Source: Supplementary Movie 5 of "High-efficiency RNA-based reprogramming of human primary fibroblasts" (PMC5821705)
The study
The authors transfect human primary fibroblasts with modified mRNAs encoding reprogramming factors plus miRNA-367/302 mimics, derive induced pluripotent stem cell (iPSC) lines without genomic integration, and test what those lines can turn into.

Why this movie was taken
It is part of the differentiation tests, here for mesoderm. The line is I50S-1, derived from skin fibroblasts of a 50-year-old donor that had been passaged until senescent. The iPSCs were put in suspension as embryoid bodies (cell aggregates) and given a cardiomyocyte protocol with BMP4, activin A, bFGF, VEGF and DKK1; cultures were examined at about day 14, although the exact day of this recording is not stated. Transmitted bright-field on a spinning disk microscope, grey scale, with no fluorescent marker; one panel with black borders. The printed clock runs from 0 to about 12.5 s. Scale bar 100 µm.

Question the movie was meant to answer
Do aggregates made from this iPSC line show any functional behaviour of heart muscle cells, and if so, where in the aggregate?

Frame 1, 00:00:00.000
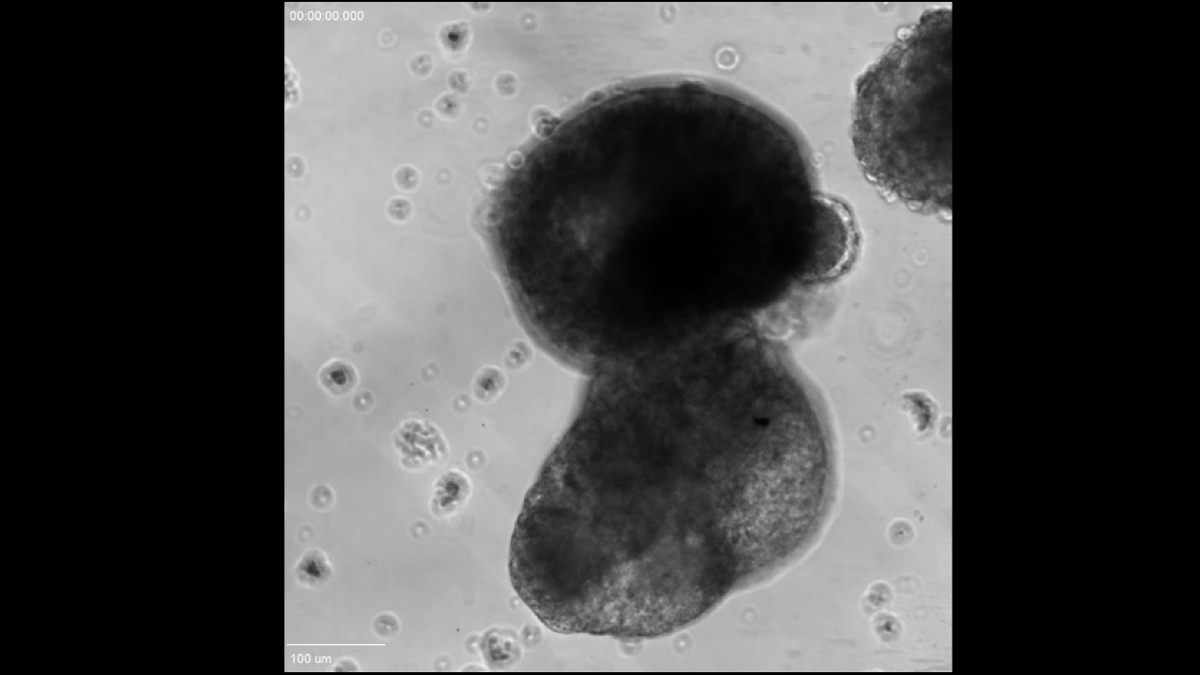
These embryoid bodies grew from iPSCs of a senescent 50-year-old donor's fibroblasts. In this kind of protocol, BMP4 and activin A, supported by bFGF, push pluripotent cells into mesoderm; DKK1 then blocks Wnt signalling to favour cardiac fate, and VEGF supports cardiovascular progenitors. Immature cardiomyocytes made this way usually fire without nerves: membrane depolarisation opens calcium channels, calcium rises, sarcomeres shorten, and gap junctions pass the impulse on so that neighbours contract together. With no marker for cardiac proteins, the test here is mechanical: does any part of the tissue shorten and relax rhythmically by itself, and which part?

The main aggregate, nearly 600 µm long, has joined lobes. The upper one is so thick and cell-dense that little light passes, with a smooth, rounded border and a small bud on its flank. The lower lobe is more translucent in patches, which suggests thinner or looser tissue, perhaps fluid-filled spaces, and uneven differentiation. A broad neck connects them, so one lobe could pull on the other. Rounded single cells and fragments nearby were probably shed, many of them dying. A separate aggregate at the edge offers a comparison. Tissue density does not identify heart muscle, and one still frame cannot tell whether the tissue is contracted, relaxed or non-contractile.

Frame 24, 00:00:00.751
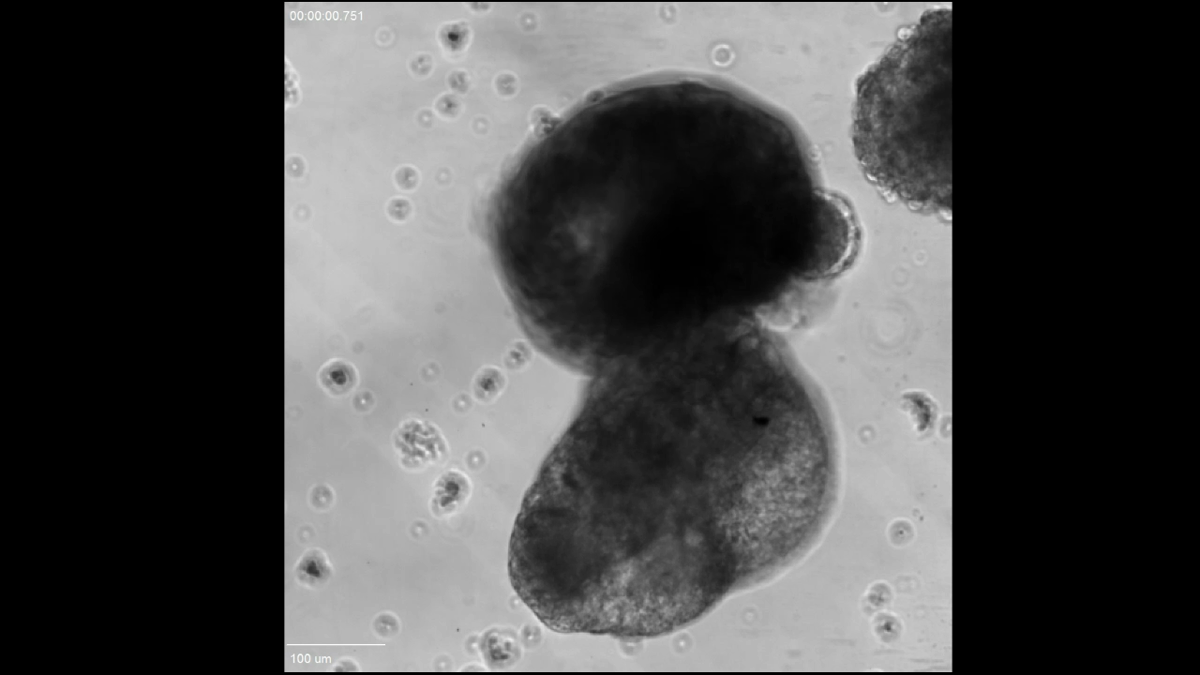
The aggregate makes its first twitch, and the motion is first detectable both around the neck and in the upper lobe. By 0.5 s the neck's notch opposite the bud has drawn inward by 1 to 2 µm, the lower lobe's flank nearest the neck has bulged about 1 µm, the bud has risen less than 1 µm and small cells on the opposite flank have begun to blur. By 0.75 s the upper lobe turns: the bud rises about 4 µm away from the neck, while the opposite flank and the paler patch sink toward it. A rounded cell attached high on that flank drops out of focus, so the lobe also rolls in depth. The lower lobe's far end moves less than 1 µm and the separate aggregate and most loose cells stay put, which argues against stage drift or a general current; one loose cell above the lobe is swept about 5 µm, probably by displaced medium.

Such speed suits sarcomere shortening after a calcium rise; non-muscle actomyosin usually reshapes tissue over seconds to minutes. A lobe that turns about its attachment could be swung by cells shortening in the neck, or in its own opaque core. A single movement does not yet show rhythm.

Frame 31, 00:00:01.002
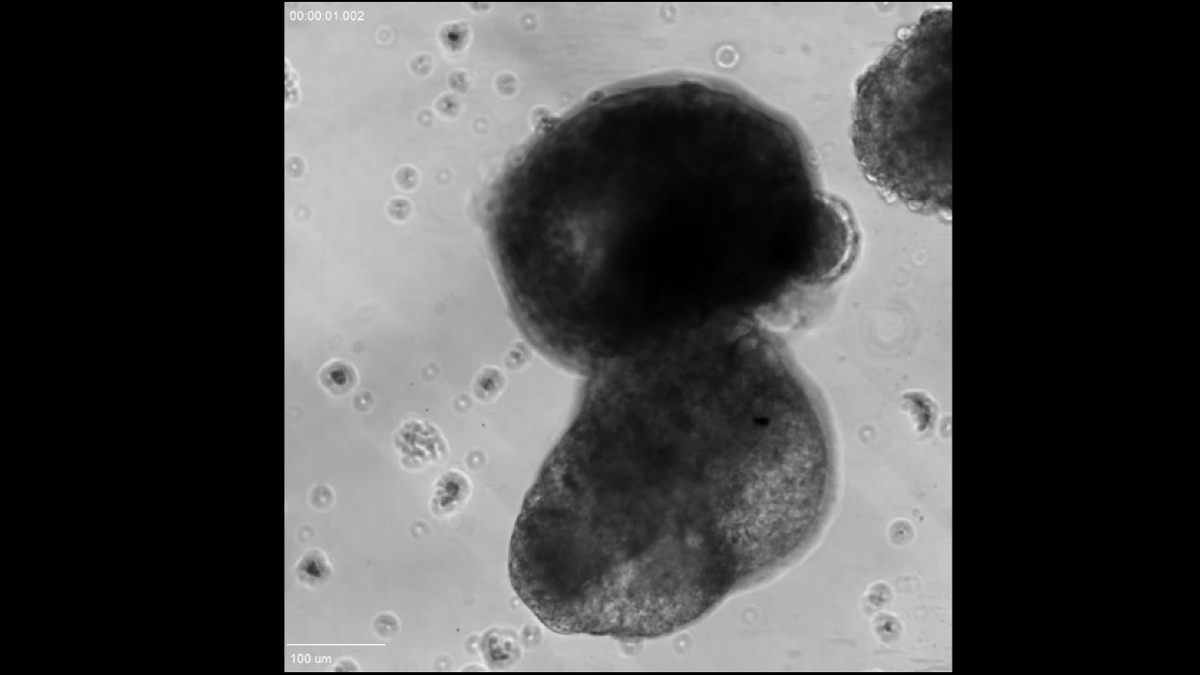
The upper lobe now turns back, which makes the earlier movement a brief twitch, but one flank swings the other way. Within a quarter second the bud falls 3 to 4 µm, nearly to its resting level, and the cell attached high on the opposite flank swings back up by about 10 µm. The lower part of that flank and the paler patch instead bulge outward by 4 to 7 µm, and the neck's notch beside them reverses from inward to outward. Small cells on the flank are still mostly blurred, so the roll has not fully reversed.

Out-and-back motion of the bud within about half a second fits heart muscle: SERCA and the sodium–calcium exchanger probably clear calcium, cross-bridges detach, and stretched titin and surrounding tissue recoil. The bulge could be elastic rebound, or tissue squeezed sideways by cells deeper in the lobe that are still shortening; the opaque core hides which. The lower lobe's flank nearest the neck eases back with the bud, while its far end and the separate aggregate show no beat of their own. One twitch cannot show rhythm; a repeat would.

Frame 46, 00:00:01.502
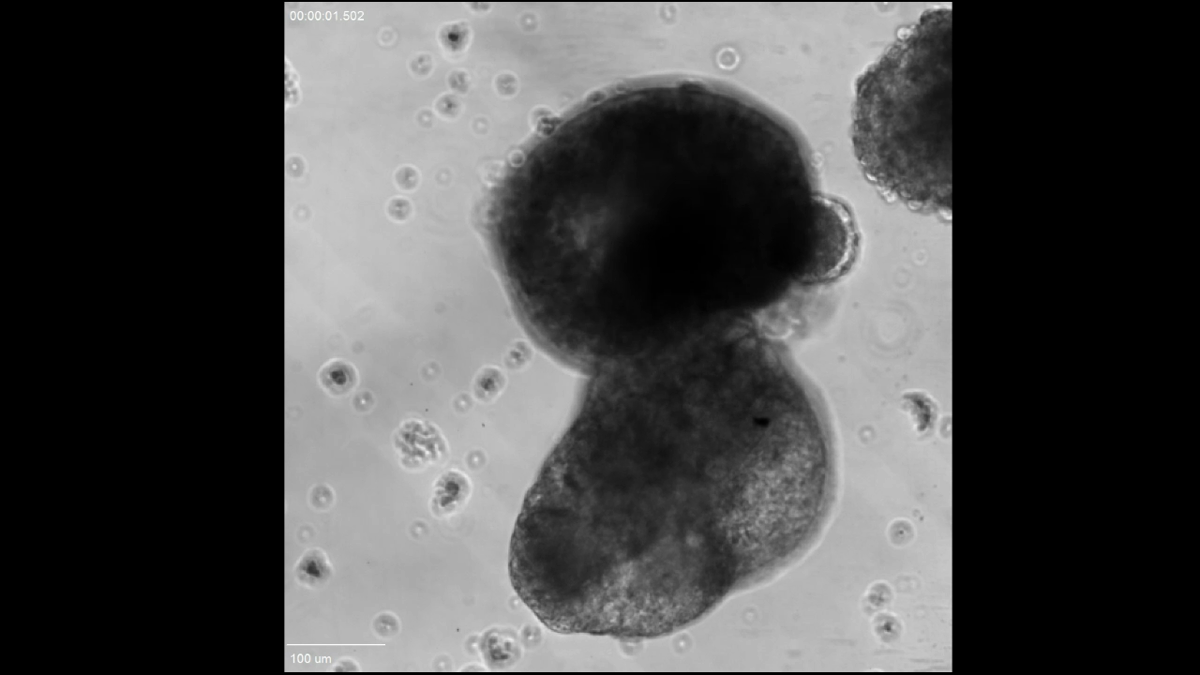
The upper lobe finishes its first relaxation by overshooting and then settling, without contracting again. In the first quarter second the bud drops about 2 µm below its resting level while the opposite flank stays bulged; in the second, the bud rises most of the way back and the flank and paler patch return inward by about 3 to 4 µm. The patch dims and moves back up as it goes, and small cells on the flank regain most of their focus. The soft tissue beneath the bud sinks to rest, and the lower lobe's flank nearest the neck is already quiet.

A rebound past rest would fit stretched tissue recoiling once cross-bridges detach, with drag from the medium and slower non-muscle tissue damping it; a late contraction at the flank could add to it, and the movie cannot separate these. The loose cell above the lobe drifts a little toward it, probably following displaced medium. The pause before any next beat would let pacemaking cells depolarise again, but rhythm is still unproven.

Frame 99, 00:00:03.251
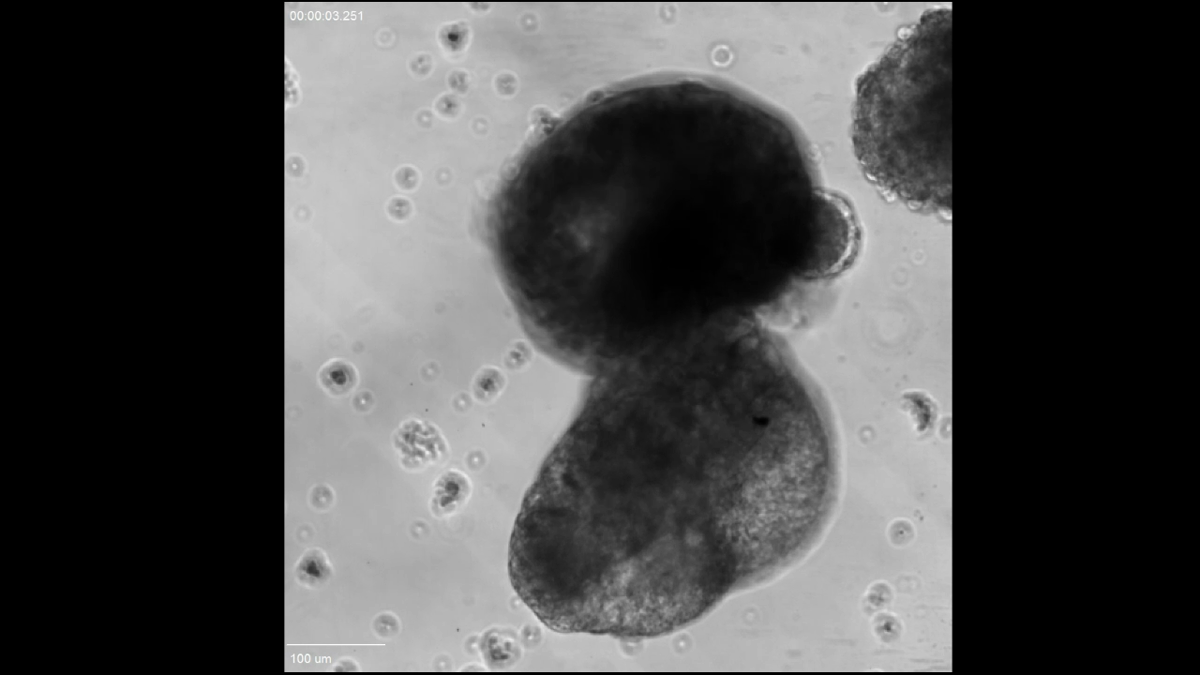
The aggregate contracts a second time, after more than a second of stillness, and again the neck leads. At 3.0 s the neck's notch and the lower lobe's flank nearest the neck have just begun to move, by less than 1 µm, while the bud has hardly risen. A quarter second later the upper lobe has turned as before: the bud is up about 4 µm, the opposite flank has sunk toward the neck with its attached cell carried about 10 µm, and the small cells there are blurred. The neck's notch draws in by up to 3 µm and the lower lobe's flank bulges by 2 to 3 µm; its far end moves less than 1 µm and the separate aggregate stays still.

This repeat of direction, order and moving parts suggests that the same contractile region fired again. The two twitches began about 2.25 to 2.75 s apart, or 22 to 27 beats per minute if regular. During the pause, pacemaker-like cells were probably depolarising through HCN current and sodium–calcium exchange driven by calcium leaking from the sarcoplasmic reticulum; neither is visible here. The loose cell above is displaced again, supporting stirred medium. One interval shows repetition, but regular rhythm needs a third beat.

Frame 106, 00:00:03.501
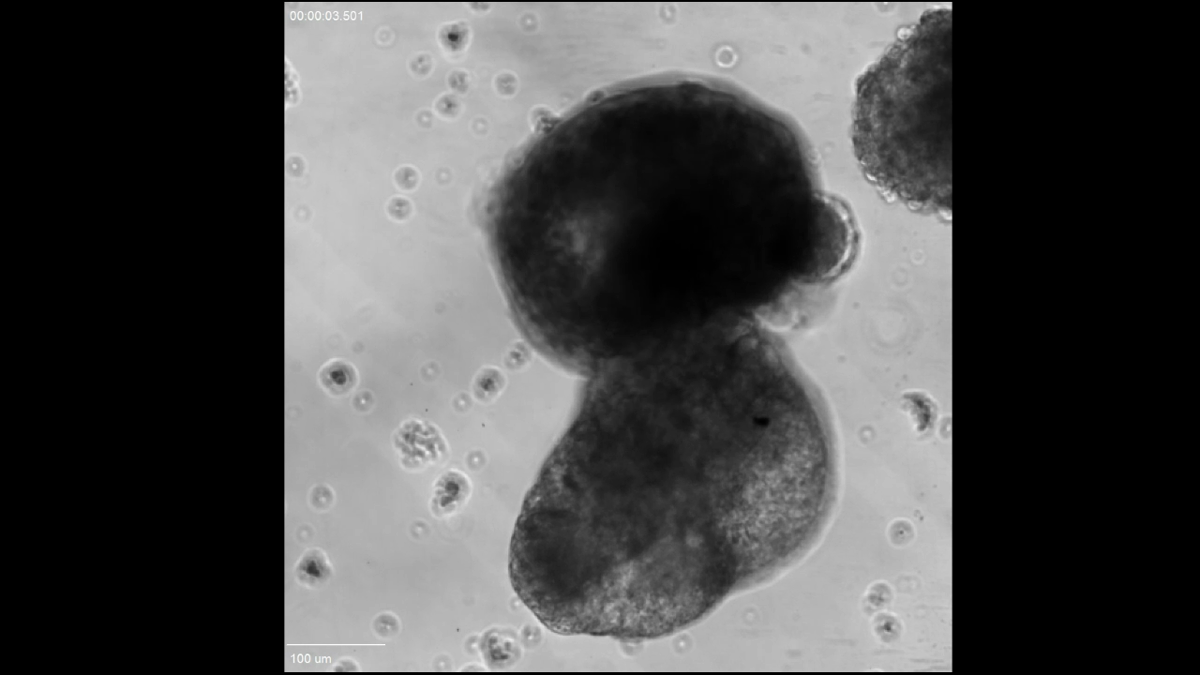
The upper lobe has probably passed its second peak, with the same quick reversal as the first beat. Within a quarter second the bud drops about 3 µm toward the neck, and the cell attached high on the opposite flank swings back up by about 10 µm. The lower part of that flank, the paler patch and the adjoining corner of the neck move outward by roughly 4 to 8 µm, while the bud moves less than 2 µm sideways. The lobe is therefore turning and widening, not simply sliding. Small cells on the flank are still blurred and the border beside the bud is still angular, so recovery is incomplete.

As calcium is probably cleared and cross-bridges detach, elastic tissue would restore the lobe's shape; a late contraction deeper in the lobe could also push this flank outward. The lower lobe's flank nearest the neck has already recovered more than half of its bulge. Because that region also moved first, contractile cells in or near the neck are at least as likely as passive pulling. The far end and the separate aggregate show no beat of their own.

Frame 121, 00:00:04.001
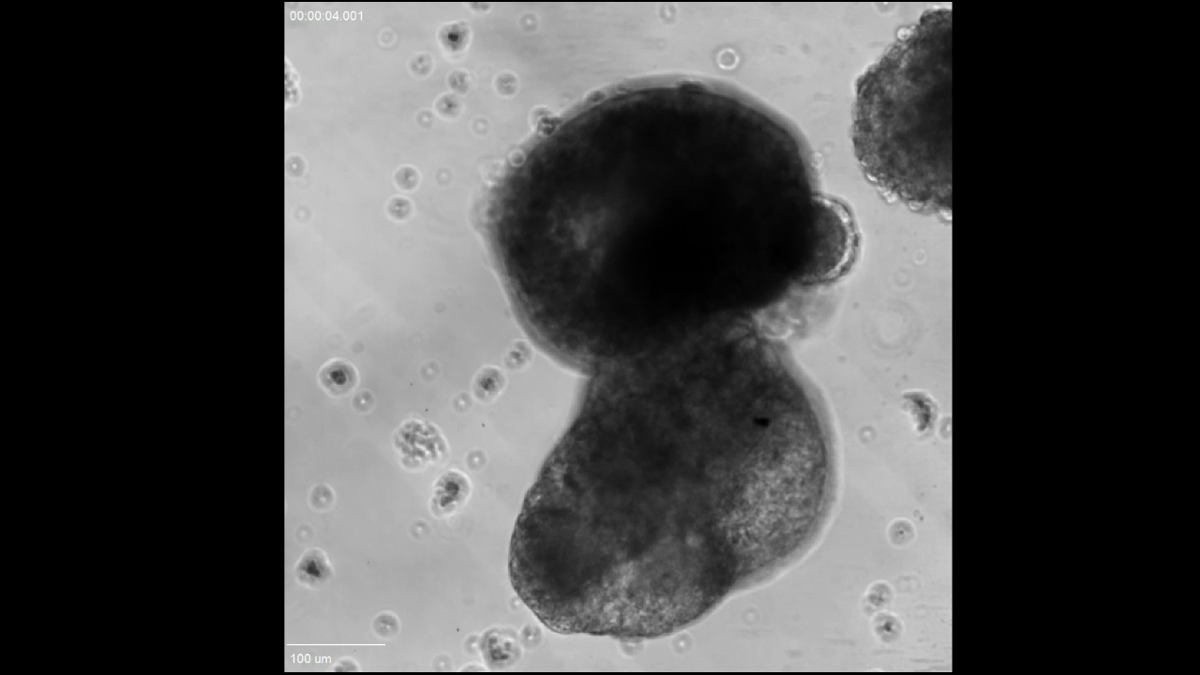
The upper lobe completes its second relaxation in the same way as the first, including the rebound. The bud drops about 3 µm in the first quarter second, to about 2 µm below its resting level, then rises about 1 µm. Most of the refocusing of small cells on the opposite flank also comes in that first quarter second. The flank and the dimming paler patch stay bulged until then and shift back inward by several micrometres only in the second, so the outward bulge was transient. Elastic rebound and rolling explain this well, but a brief late contraction there is still possible.

Matching phases of the two twitches lie about 2.5 s apart, within the coarse sampling, which narrows the provisional rate to about 24 beats per minute. The repeated time course suggests that the same coupled cells fired and that calcium clearance and elastic recoil were similar each time. The pigmented speck in the lower lobe and the separate aggregate hardly move. If the pacemaking is regular, the next beat is due at about 5.5 to 6 s.

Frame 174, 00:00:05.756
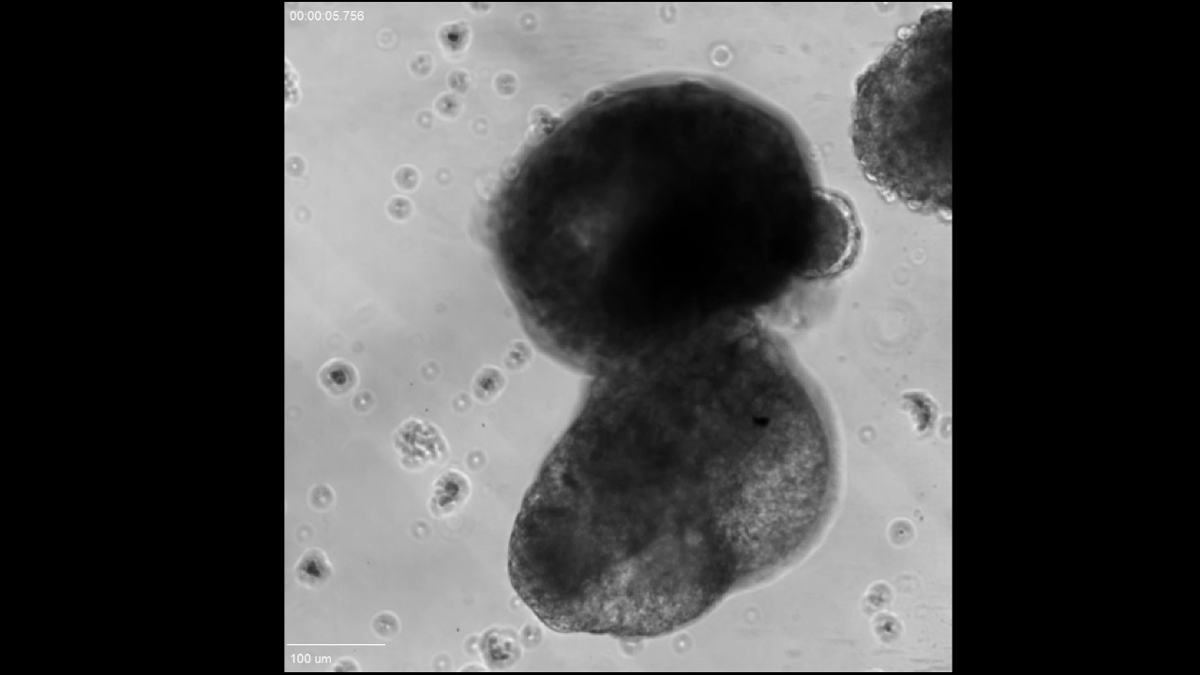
The aggregate contracts a third time, on schedule, so the twitching now counts as rhythmic. At 5.5 s only the neck's notch and the lower lobe's flank nearest the neck show a trace of movement, while the upper lobe is still at rest. A quarter second later the upper lobe has turned: the bud is up about 4 µm, the opposite flank and its attached cell have sunk toward the neck, and small cells there and the soft tissue beneath the bud have lost focus. The neck's notch has drawn in by about 3 µm and the lower lobe's flank has bulged by about as much. Onsets average about 2.5 s apart, or roughly 24 beats per minute.

Regular firing without any visible outside trigger suggests that cells in this aggregate pace themselves and recruit the same coupled cardiomyocyte-like cells each time. The order, neck first and upper lobe after, suggests that contraction starts in or near the neck, with the free lobe swung as a load or activated slightly later; bright-field cannot show voltage or calcium to decide. The lower lobe's far end moves less than 1 µm. The loose cell above is displaced by 5 to 6 µm, again consistent with stirred medium.

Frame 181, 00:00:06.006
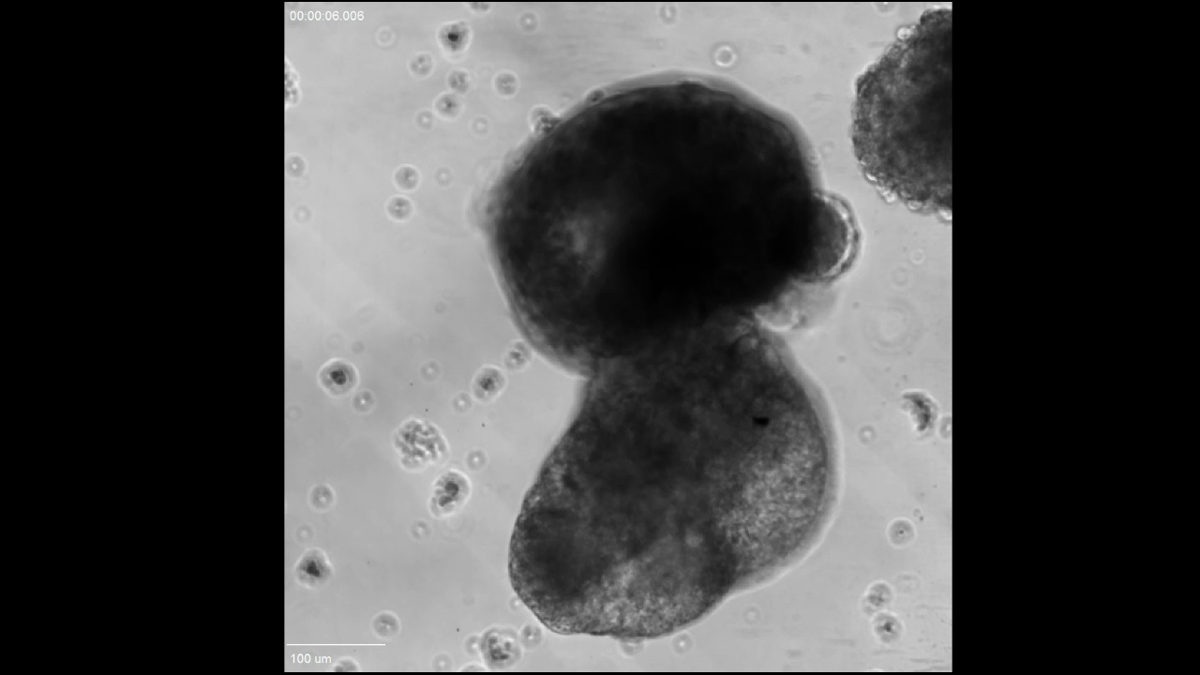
The upper lobe appears to pass its third peak and turn back, in almost the same way as the second beat. Within a quarter second the bud drops 2 to 3 µm toward the neck, while the lower part of the opposite flank, the paler patch and the adjoining neck corner move outward by roughly 4 to 9 µm. The cell attached high on that flank swings back up by about 10 µm, but the small cells around it are still blurred and the border beside the bud is still angular.

Because this outward bulge returns at the same phase, it is probably built into each beat. Either recoil turns the lobe around its attachment, or excitation spreading through gap junctions from near the neck reaches deeper cells of this lobe slightly later and squeezes the flank outward; the opaque tissue hides which. Early relaxation now recurs about 2.5 s apart across three beats, supporting a steady rate near 24 per minute, though quarter-second sampling would hide small variations. The lower lobe's flank nearest the neck has lost most of its bulge already, ahead of the upper lobe; its far end and the separate aggregate show no beat of their own.

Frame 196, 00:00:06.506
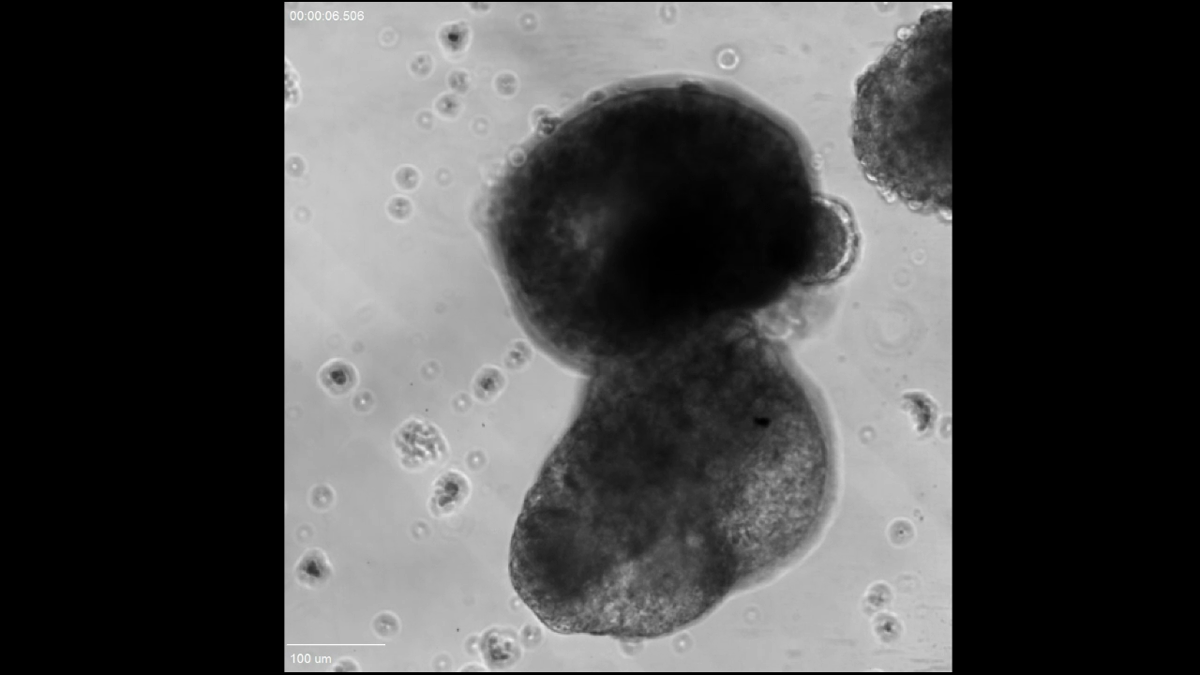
The upper lobe nearly completes its third relaxation, repeating the sequence of the second beat. The bud falls about 3 µm in the first quarter second, to 1 to 2 µm below its resting level, and stays there. The small cells on the opposite flank sharpen mostly in that step, while the flank pushes out a little farther. It and the dimming paler patch shift back inward by about 3 to 5 µm only in the second quarter. The turn therefore reverses before the sideways bulge does, so recoil has at least two phases. Unequal stiffness around the neck could cause this, as could a part of the lobe that contracts or relaxes later.

Such similar recoveries suggest that each beat recruits much the same coupled cells and that their calcium is cleared at a similar pace. Judged from the first two beats, visible motion takes about 1.25 s of each 2.5 s cycle, leaving a long pause that suits slow, immature pacemaking. The lower lobe's far end and the separate aggregate still show no beat of their own. If the rhythm holds, the next contraction should start near 8 s.

